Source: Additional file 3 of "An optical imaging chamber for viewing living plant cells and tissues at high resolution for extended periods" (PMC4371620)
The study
The authors describe a perfusion imaging chamber for viewing living plant cells and tissues at high resolution over long periods. A mesh holds the sample near the cover glass, out of the direct flow of medium.

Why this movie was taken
To test tiled imaging of a specimen larger than one field of view (212 × 212 µm). A young leaf of an Arabidopsis thaliana seedling, about 7 days old when put in the chamber, expresses 35S::GFP-alpha tubulin 6, which labels microtubules (shown in grey). The seedling is perfused with ¼ strength MS medium. Confocal, 40x/1.2 water objective; each frame is a maximum projection of planes 2 µm apart, stitched from tiles with 10% overlap. Fully black areas are probably outside the tiles. Single panel; printed clock 0 to 63 hours. The stated interval is 1 hour, but the file has 49 frames, so trust the clock. Scale bar 100 µm.

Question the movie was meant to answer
What happens to the leaf and its cells over the recording, and can the whole organ be followed at cellular resolution?

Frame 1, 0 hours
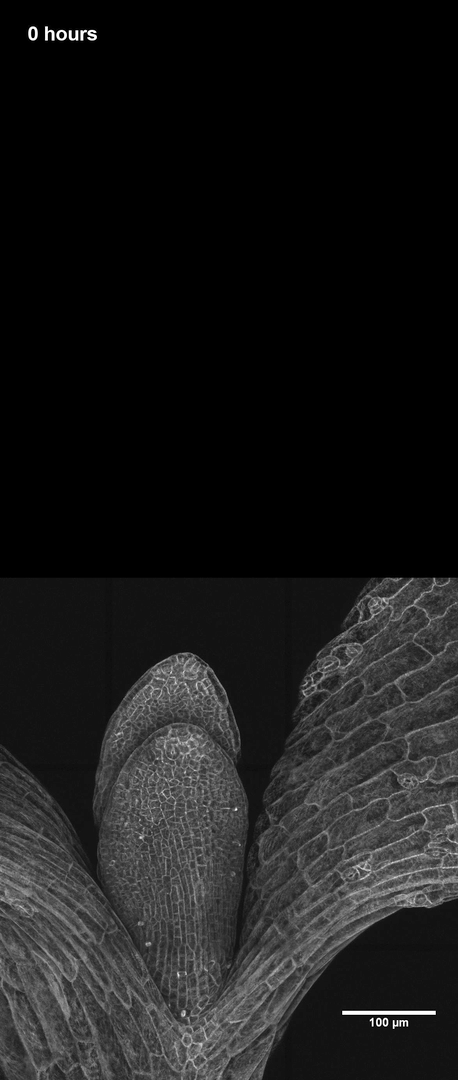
The shoot tip of this seedling is building its first true leaves. Two primordia stand between the cotyledon bases, one in front of the other, and hide the meristem that presumably produced them. We probably see the outer, future lower (abaxial) face of the front leaf, about 320 µm long. A leaf this young normally grows by coupling division to turgor-driven wall expansion. Cortical microtubules guide cellulose deposition and so bias the direction of expansion, while spindles and phragmoplasts carry out division. In Arabidopsis leaves, proliferation generally stops first at the tip and last toward the base.

GFP-tubulin outlines cells in both organ types, and their states differ. The primordia are packed with small cells, consistent with proliferation. Along the front leaf's midline they form long files, probably the future midrib and petiole, whereas cells near the tips are less aligned. Just below the front leaf's tip two curved cells already flank a slit, probably a young stoma, so maturation has begun there. A few bright spots could be mitotic arrays but are unresolved here. The cotyledon epidermis is far more mature, with large elongated cells, fine cortical arrays and paired guard cells forming stomata.

The experiment asks whether perfused leaves keep growing, and whether division, expansion and stomatal formation can be followed cell by cell across the organ. A single frame shows no rates yet.

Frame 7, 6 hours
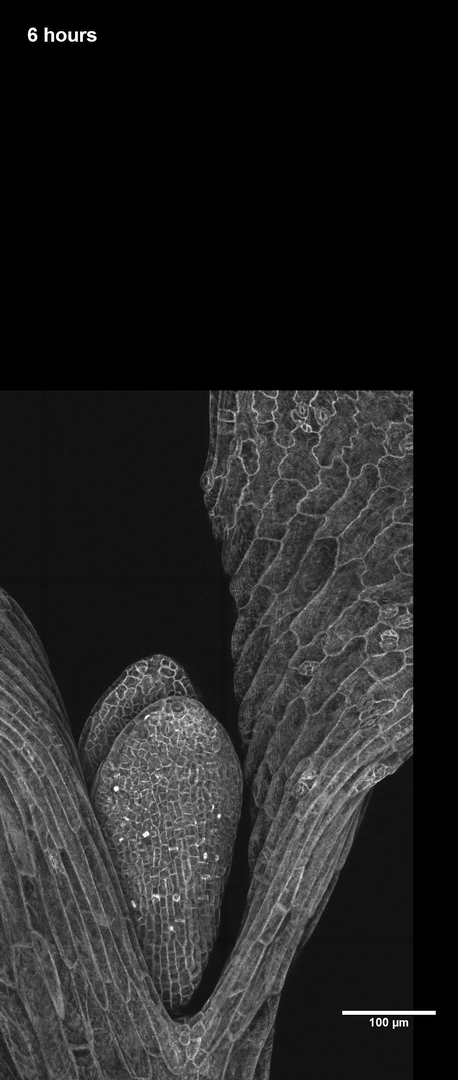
The young leaf is probably entering a burst of cell division while the cotyledons rise around it. Intense, compact GFP-tubulin bodies go from a few at the start to well over a dozen by 4-6 hours, mostly in the middle and lower blade, with few at the tip. Their positions change from hour to hour, as expected of short-lived spindles and phragmoplasts, so this strengthens the earlier guess that they are mitotic. The tip-poor pattern fits proliferation persisting nearer the base. Recovery from mounting could have partly synchronised the cells, but better focus may also add to the count.

The right cotyledon swings steadily upright, most clearly after 2 hours, and its petiole steepens. Faster expansion on the petiole's lower side could do this, as in hyponasty, though relaxation after mounting is possible. Its lobed pavement cells and distal stomata are newly imaged, not newly formed.

The front leaf is only slightly longer from end to end, but its surface is expanding: cells across its face move apart by about 10% lengthwise and 6% sideways over the six hours. Tilt alone would not stretch both directions. The leaf also covers more of its partner, where tilt may add to growth.

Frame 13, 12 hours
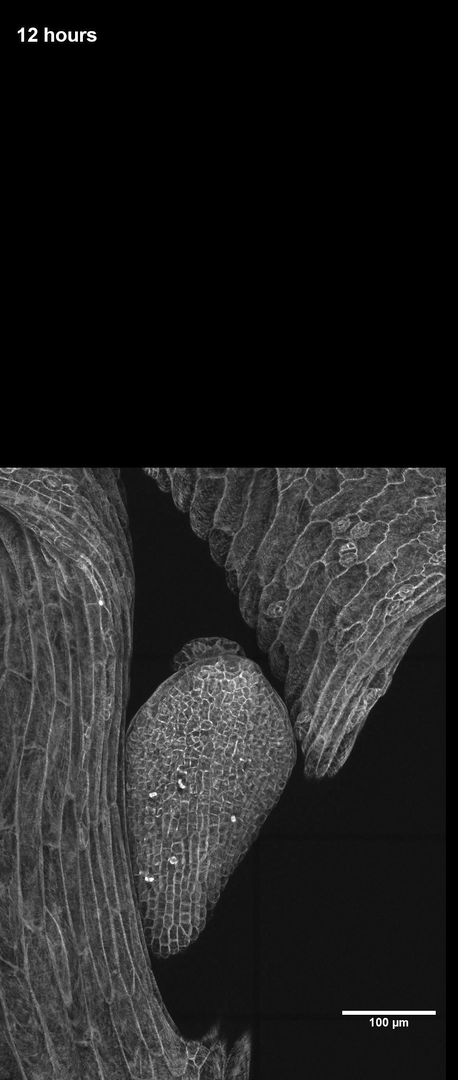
The front leaf is growing in both directions while its proliferative zone keeps dividing. Between 6 and 12 hours cells on its face move apart by about 14% lengthwise and 9% sideways, roughly 2.2 and 1.4% per hour, and the blade broadens from about 165 to 180 µm. Visible length nevertheless stays near 335 µm, because the lowest cell rows drop out of view as the base sinks below the imaged planes. Tilt may contribute to either figure. Bright GFP-tubulin bodies keep changing places hourly, as short-lived mitotic arrays should. They also appear along the upper flanks around 8-9 hours, then look sparser by 12 hours. That widens the dividing region beyond the middle and lower blade, but the extreme tip stays poor in them. Hourly sampling cannot show whether division has slowed.

The cotyledons continue to reorient. The left petiole swings upright against the leaf, bringing its stomata and short-celled files into view; a compact bright body in one such file at 12 hours may be a late division, perhaps in the stomatal lineage. The right blade leans inward. Differential petiole growth could drive this, but the hidden rear leaf and leaning front leaf suggest the shoot is also rolling. From 9-10 hours the right petiole appears to break, most likely because it passes outside the imaged depth rather than being severed.

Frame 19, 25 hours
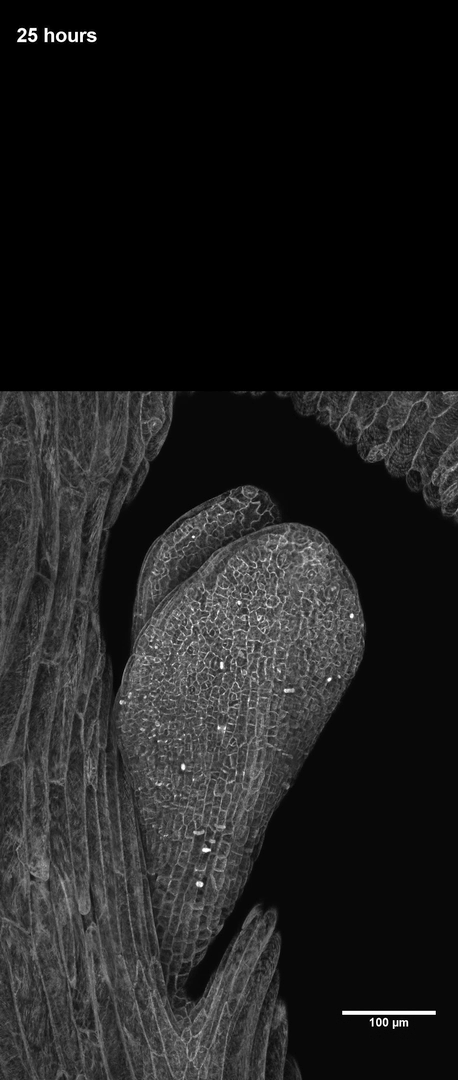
The front leaf is growing fast in both directions while its cells keep dividing. Between 12 and 25 hours the visible blade and petiole lengthen from about 335 to 535 µm and the blade widens from about 180 to 245 µm. Part of the length gain is base coming into view by 14 hours, but cells on the face also move apart by nearly 3% per hour lengthwise and just over 1% sideways from 12 to 16 hours, most strongly toward the base, where tilt may exaggerate it. Cells on the blade remain small, so division is probably keeping pace with wall expansion.

Compact GFP-tubulin bodies are plentiful at 24 hours and fewer, in new places, at 25. At 24 hours several cells in the basal midline files carry flattened full-width rings, as preprophase bands would look: these cortical bands mark the coming division plane, here across the file. At 25 hours solid compact bodies lie about where two of the rings were, as if those cells had entered mitosis. One body appears near the tip at 16 hours, so the tip is not division-free.

The rear leaf emerges beside its partner, with larger, wavy-edged distal cells suggesting tip-first differentiation. Between 16 and 24 hours, unrecorded, the right cotyledon moves away, through petiole growth, shoot rolling or pressure from the enlarging leaves.

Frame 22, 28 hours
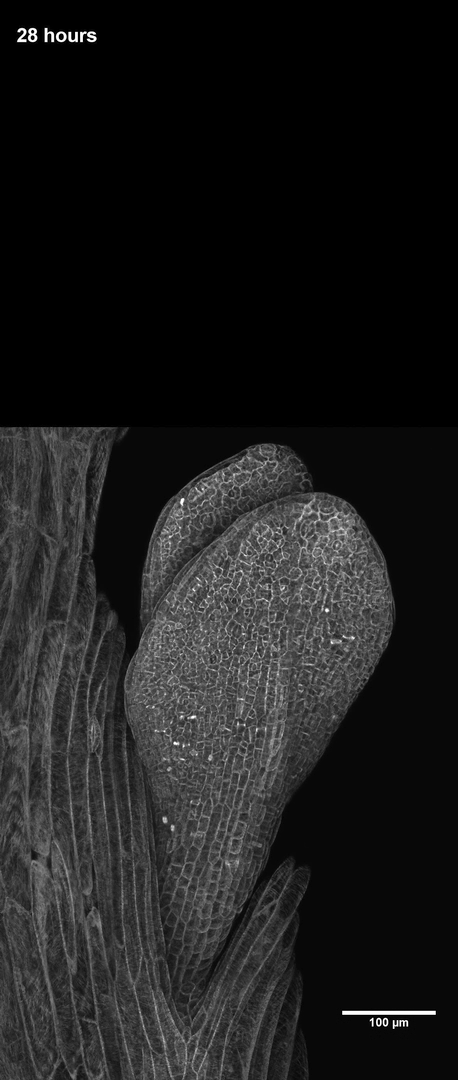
The front leaf keeps growing at roughly 2% per hour, by division plus wall expansion, and growth is concentrated toward its base. Cells along the future petiole move apart lengthwise at about 3% per hour, those in the blade at about 1%, with sideways growth slower still; visible length rises from about 535 to 560 µm. The petiole is therefore already elongating faster than the blade.

The leaf is also maturing from the tip. The guard-cell pair present near its tip from the start is still there, and a smaller one, clear since 24 hours, lies nearby around a bright slit. Both persist through all four hours, so they are established structures rather than mitotic arrays; the rear leaf has a similar one. Compact GFP-tubulin bodies, by contrast, change place hourly. They lie along the basal midline at 25 hours, higher on the midrib at 27, and mainly on the lower left flank at 28. A few remain in the upper blade and one appears in the rear leaf, so the tip-to-base gradient is graded, not a sharp boundary.

The right cotyledon leaves the field by 28 hours, partly because the imaged area's upper edge drops.

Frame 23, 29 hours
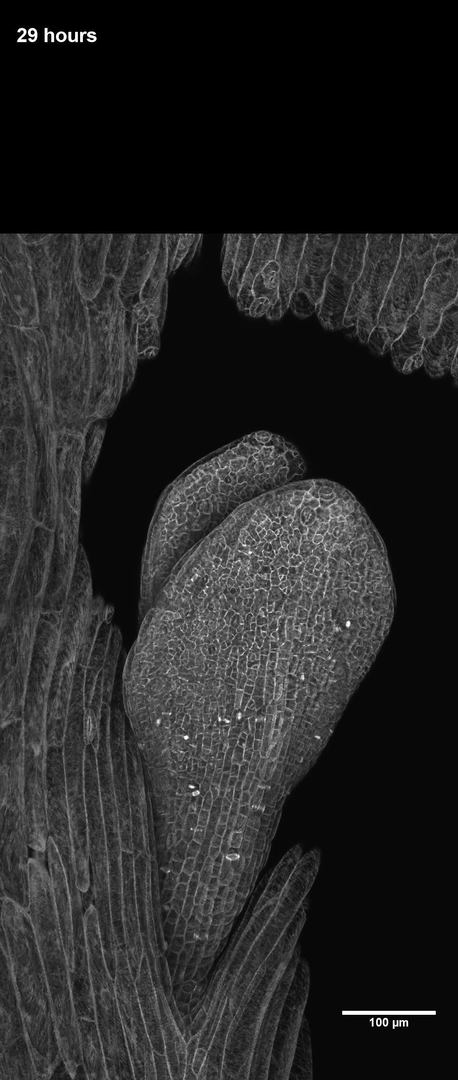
The front leaf keeps expanding and dividing at about its earlier pace. Visible length and width each gain only a few micrometres, in line with roughly 2% per hour, and the rear leaf's tip advances alongside. The dividing cells have turned over again: the GFP-tubulin bodies on the lower left flank at 28 hours are replaced by others scattered across the lower blade and down the midline files, with a couple on the right flank. In one lower midline cell, tubulin forms a bright, flattened ring across the file. The same cell carried a broader, fainter band at 28 hours, so this is probably a preprophase band narrowing around the cell cortex; in other Arabidopsis epidermal cells narrowing takes up to about an hour (PMC5443160). It would mark a division plane across the file, adding a cell along the leaf's length. Guard-cell pairs remain at both leaf tips.

The taller imaged area shows the left cotyledon's upper part and probably the right cotyledon's stomata-bearing blade edge. Its disappearance at 28 hours was therefore largely a limit of the imaged area, not rapid movement.

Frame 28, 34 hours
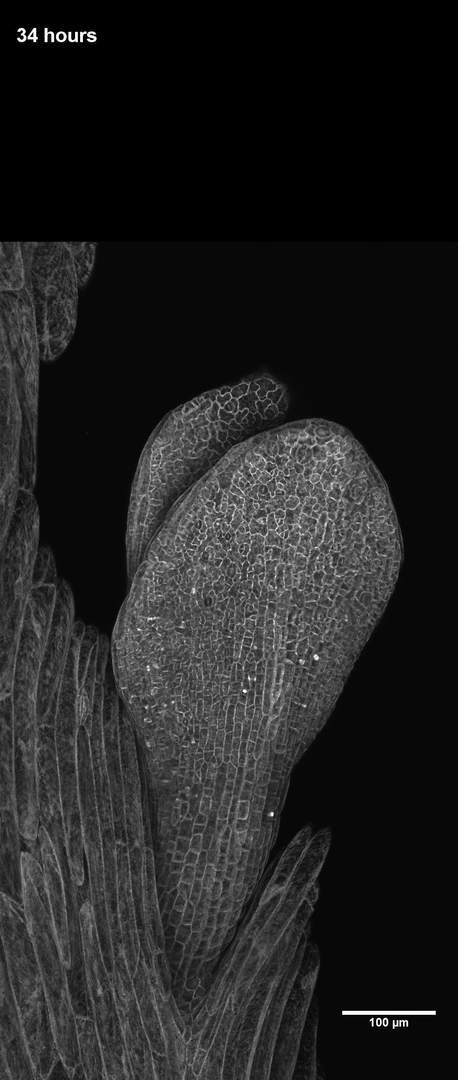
The front leaf keeps expanding while division fades from its petiole region. Visible length rises from about 580 to 650 µm and blade width to about 295 µm, roughly 2% per hour lengthwise, easing slightly by 34 hours. Petiole cells move apart at about 3% per hour, blade cells at only about 1.3%. Compact GFP-tubulin bodies and cross-file bars crowd the basal files through 31 hours, then dwindle. The cell ringed at 29 hours holds a compact bright body at 30 that is gone by 31. Another carries a full-width bar at 31, a thicker one at 32 and a new cross wall at 33, so preprophase bands here do lead to divisions that add cells lengthwise. By 34 hours bodies persist mainly on the lower left flank and mid-blade. This may be a lull after a loosely synchronous round rather than proliferative arrest; isolated bodies in the upper blade at 30, 31 and 33 hours confirm that division is not confined to the base.

Both cotyledons move distally from the fixed shoot base. On the right blade the same cell junctions shift about 15-25 µm per hour together with the visible edge, so this is true displacement, probably through petiole elongation, although the edge itself is also losing cells, probably as they leave the imaged depth.

The rear leaf's tip stoma vanishes after 30 hours as its tip apparently leaves the imaged depth, exposing cell outlines below the surface.

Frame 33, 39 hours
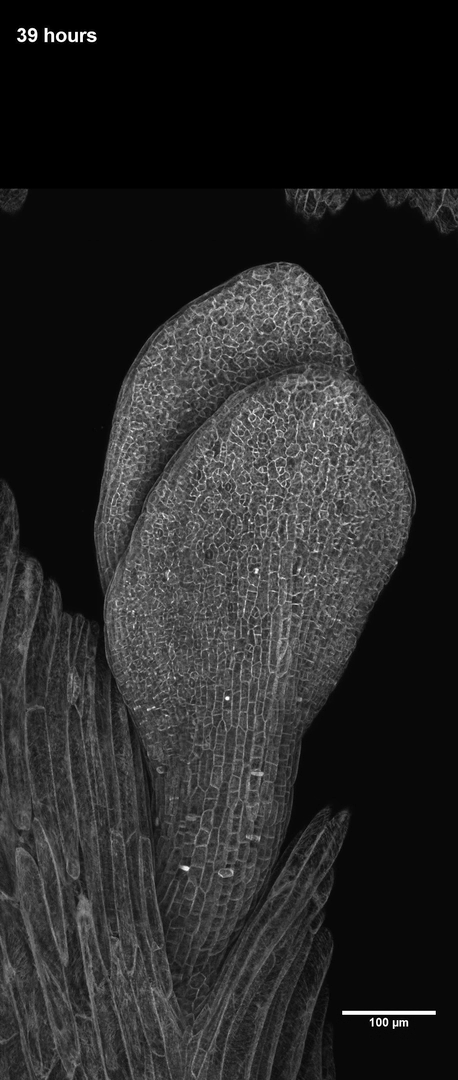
The petiole region has resumed dividing, so its quiet spell at 34 hours was probably a lull rather than proliferative arrest. Compact GFP-tubulin bodies dot the blade and left flank at 35 hours and thin out at 36. The petiole was never wholly silent: one cell on its right side carries a full-width bar at 35 hours and a solid body at 36. Arrays then turn up low in the petiole files by 38. At 39 hours several cross-file bars and a flattened ring lie there; the ring's cell held a looser, broader band at 38, so it is probably a preprophase band narrowing around a coming lengthwise-adding division. A bright body in the upper blade at 38 hours is gone an hour later, as expected of a mitotic array among maturing cells and young stomata.

The front leaf grows about 1.5% per hour, to roughly 705 µm visible length and 310 µm width. Petiole cells still separate lengthwise at about 3% per hour, blade cells at less than 1%. The rear leaf's surface and tip stoma return by 36 hours, confirming they had left the imaged depth. Its tip then advances about twice as fast as the front leaf's, through growth, tilting or both.

The left cotyledon keeps moving distally. The right blade edge, seen again at 38 hours, has not kept its earlier pace, so swinging or a changing depth limit may also have shaped that movement.

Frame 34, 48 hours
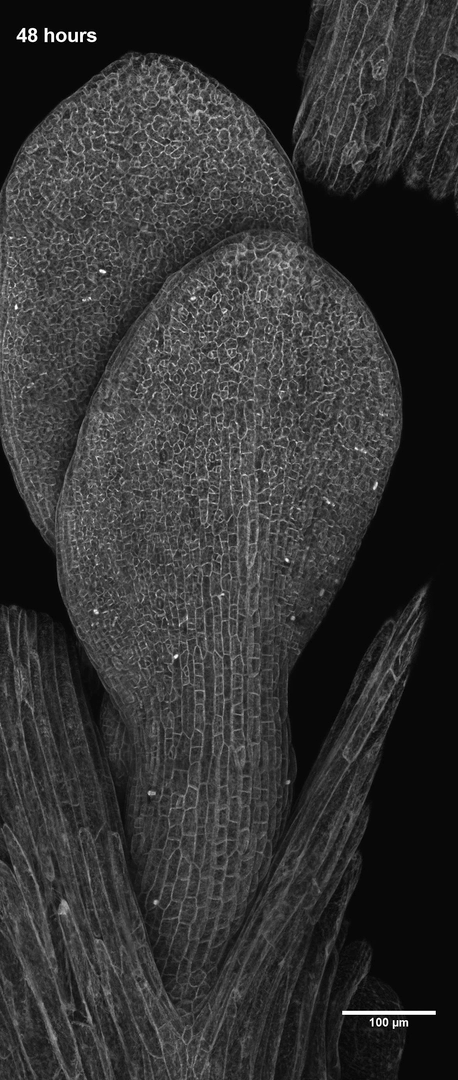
Both leaves keep growing through the nine unrecorded hours. The front leaf's visible length rises from about 705 to 850 µm (roughly 2% per hour) and its width from about 310 to 365 µm, nearly in proportion; some of the width may come from the blade turning to face the lens. Much of the length gain is probably in the petiole, now clearly set off from the blade, as its faster stretching before the gap would predict. Its midline cells remain short, so division has probably roughly matched elongation.

The petiole's cross-file bars are gone by 48 hours. Compact GFP-tubulin bodies, probably mitotic arrays, lie mostly in the blade and along its right flank, with a few at the petiole margins. Several also appear in the rear leaf, below larger, wavy-edged distal cells, so it shows the same tip-first gradient. Its tip advances over 200 µm and leans left, suggesting growth plus swinging apart.

The right cotyledon's ragged "edge" crosses elongated, stomata-bearing tissue, so it is probably where the arched organ leaves the imaged depth.

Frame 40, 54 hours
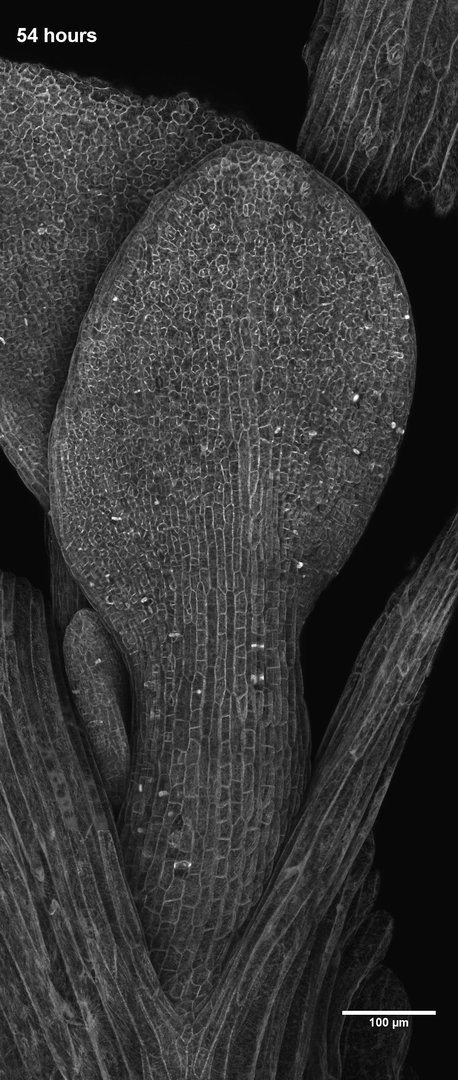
The shoot is adding a new leaf while the front leaf's petiole goes through another round of division. A finger-shaped primordium, probably leaf three or four, emerges between that petiole and the left cotyledon. Its tip, barely visible at 48 hours, advances about 90 µm by 54, through growth and probably uncovering by the older leaves.

In the front leaf, GFP-tubulin arrays appear at the blade-petiole junction by 50 hours, a site known to supply cells to both parts (PMC4664833). They crowd the left petiole files at 51-53, then become sparser there. One cell shows the sequence: a faint band at 50 hours, a full-width bar with bright ends at 51, a solid body at 52 and a new cross wall at 53. The bright-ended bars are therefore probably preprophase bands and the solid bodies spindles or phragmoplasts. Two such bars share one file at 54 hours and a flattened ring lies lower, probably the next cells to divide. This recurrence supports loosely synchronous rounds of division. Visible length gains nearly 100 µm (just under 2% per hour) and width about 25 µm. Petiole cells separate lengthwise at nearly 3% per hour and blade cells at under 1%, so the petiole drives elongation. Young stomata persist in the upper blade, where isolated mitotic bodies still appear.

The rear leaf shifts left and its tip is progressively cut off along a ragged edge, probably arching beyond the imaged depth.

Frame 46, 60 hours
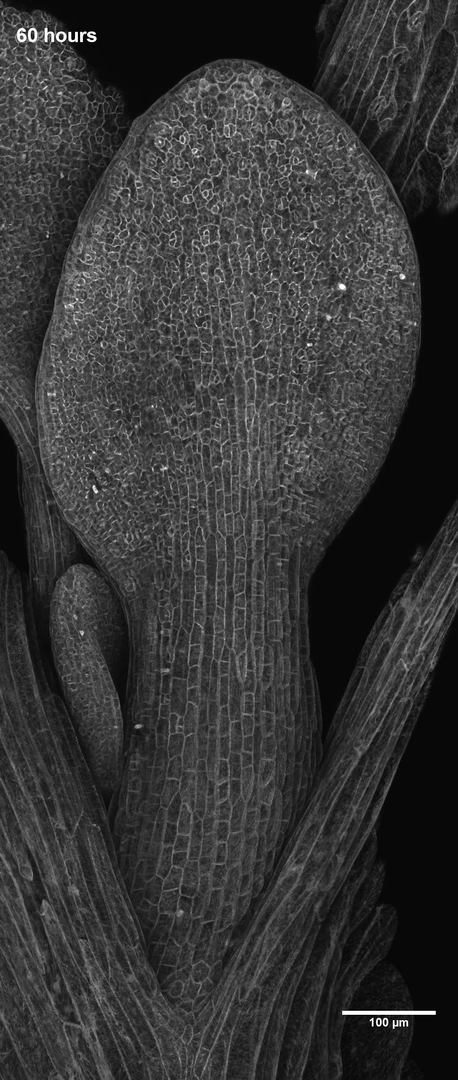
The front leaf keeps elongating as its latest round of petiole division runs down. Visible length rises from about 950 to 1035 µm (roughly 1.5% per hour) and width by only about 20 µm. The petiole stretches at about 2.6% per hour lengthwise, the blade at about 0.8% both ways, so elongation comes mainly from the petiole.

The bars and ring seen at 54 hours go on to divide their cells, confirming them as preprophase bands, which mark the future division plane. At 55 hours the upper bar and the ring have become solid, mitotic-looking bodies, with new cross walls by 56; the lower bar's cell follows about an hour later. Another petiole cell goes from a faint band at 55 hours to a new wall at 58. Such divisions add cells along the petiole. Mitotic bodies spread through the mid and lower blade and appear in the upper petiole files at 56-57 hours, then dwindle; by 60 hours the petiole is nearly clear and the blade holds few. Another lull is likelier than arrest. Young guard-cell pairs near the tip can be followed individually as growth carries them distally.

The new primordium's tip advances about 50 µm and it broadens, showing a fold along one side. This is probably early blade outgrowth, though rotation or a second primordium behind it could contribute. The rear leaf shifts further left, exposing more of its base.

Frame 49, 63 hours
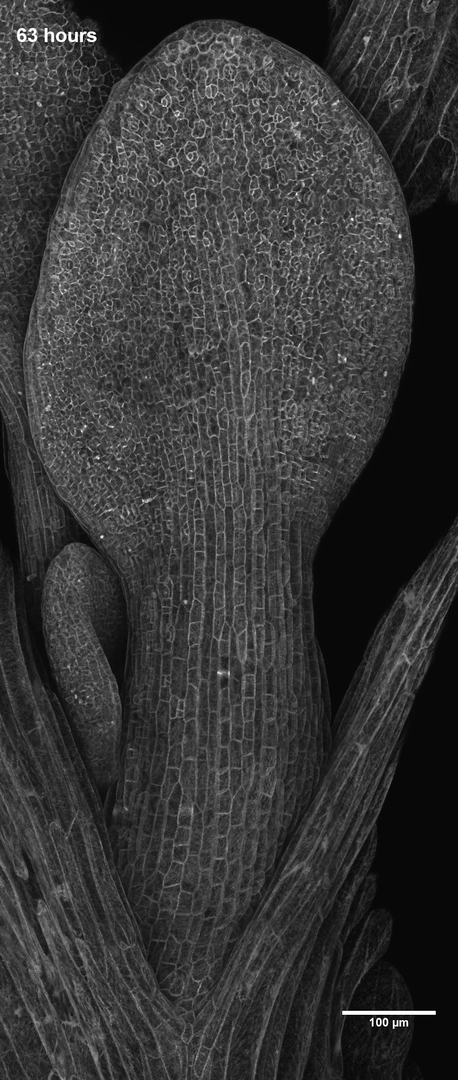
The front leaf ends the recording still growing and dividing. Visible length rises from about 1035 to 1080 µm (just over 1% per hour), while width gains only about 10 µm. The petiole still stretches at about 2.4% per hour and the blade at about 0.8%, both a little slower than earlier. The petiole stays in its lull without arresting: two bright GFP-tubulin bodies mark its base at 61 hours and none as bright follow at 62. One mid-petiole cell shows a faint broad band at 62 that sharpens by 63 into a bar with bright ends, probably a preprophase band, so a new division is being prepared. Scattered bodies in the blade also turn over hourly.

Between these brief arrays, the same young guard-cell pairs and wavy pavement cells persist as the tissue carries them distally, consistent with continuing differentiation. The new primordium's tip advances about 20 µm, with compact, probably mitotic bodies in its small cells.

Over 63 hours, visible length has more than tripled and width has grown about 2.5-fold, with many cells followable across the exposed face. Recording gaps and hourly sampling still limit complete lineages.

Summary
The young Arabidopsis leaf grows by coupling division to turgor-driven wall expansion. Cortical microtubules are known to guide cellulose deposition, while spindles and phragmoplasts carry out division. Here the front leaf's visible length rises from about 320 to 1080 µm and its width from about 165 to 425 µm over 63 hours. The early leaf surface expands in both directions, at about 2% per hour lengthwise and a little less sideways, although visible length barely changes from 6 to 12 hours as the base sinks out of view. From 24 hours growth is graded: petiole cells move apart lengthwise at about 3% per hour, easing to about 2.4%, and blade cells at about 1%. A distinct petiole is present by 48 hours. GFP-tubulin mitotic arrays change place hourly and lie mainly in the mid and lower blade and petiole. Petiole cells followed hourly go from a preprophase band to a solid, probably mitotic array to a new cross wall within about three hours, adding cells lengthwise. A guard-cell pair stands near the tip from the start, others join it from about 24 hours and wavy pavement cells appear, showing graded, tip-first maturation. The rear leaf follows a similar gradient, and a new primordium emerges from about 48 hours. The cotyledons reorient, partly leaving the imaged depth.

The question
The movie partly answers it. The leaf stays alive, grows and keeps dividing throughout: the 0, 25, 48 and 63 hour frames show the enlargement, and a probable preprophase band forming at 62-63 hours shows division still being prepared. Tiling follows the exposed front-leaf face at cellular resolution, and hourly runs such as 25-34 and 50-63 hours allow individual stomata, growth of marked regions and single divisions to be followed. It does not follow the whole organ: the opposite face is unseen, and the rear leaf and cotyledons are cut off by depth or field. Unrecorded gaps (16-24, 39-48 hours) and hourly sampling prevent complete lineages. With no unperfused or soil-grown comparison, normal growth is not demonstrated.

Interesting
1. Petiole-region division seems to come in waves, busy around 24, 29-32, 38-39 and 50-57 hours and quiet around 27-28, 33-37, 48-49 and 59-62. This could mean loose cell-cycle synchrony, set off by mounting or paced by light or the circadian clock. Confidence is low to moderate because of the gaps and one leaf. A cyclin B reporter imaged every 10 minutes under different light regimes would test it.

2. Isolated mitotic bodies persist in the upper blade among young stomata. They may be stomatal-lineage divisions, which are known to outlast general proliferation (PMC12325319). Confidence is moderate for late division, low for lineage. SPEECHLESS or MUTE reporters combined with a membrane marker would identify the cells.

3. The petiole lengthens about three times faster than the blade while its cells stay short, so division there roughly keeps pace with stretching. In other work the blade-petiole junction is a proliferative region supplying both parts (PMC4664833); here it may feed the petiole, or petiole cells may simply divide as they elongate. Confidence is high for the growth difference from 24 hours, low for the cause, and confinement by the mesh is not excluded. Cell-by-cell lineage maps with a membrane marker, cortical-array orientation measurements and unconfined controls would separate these.

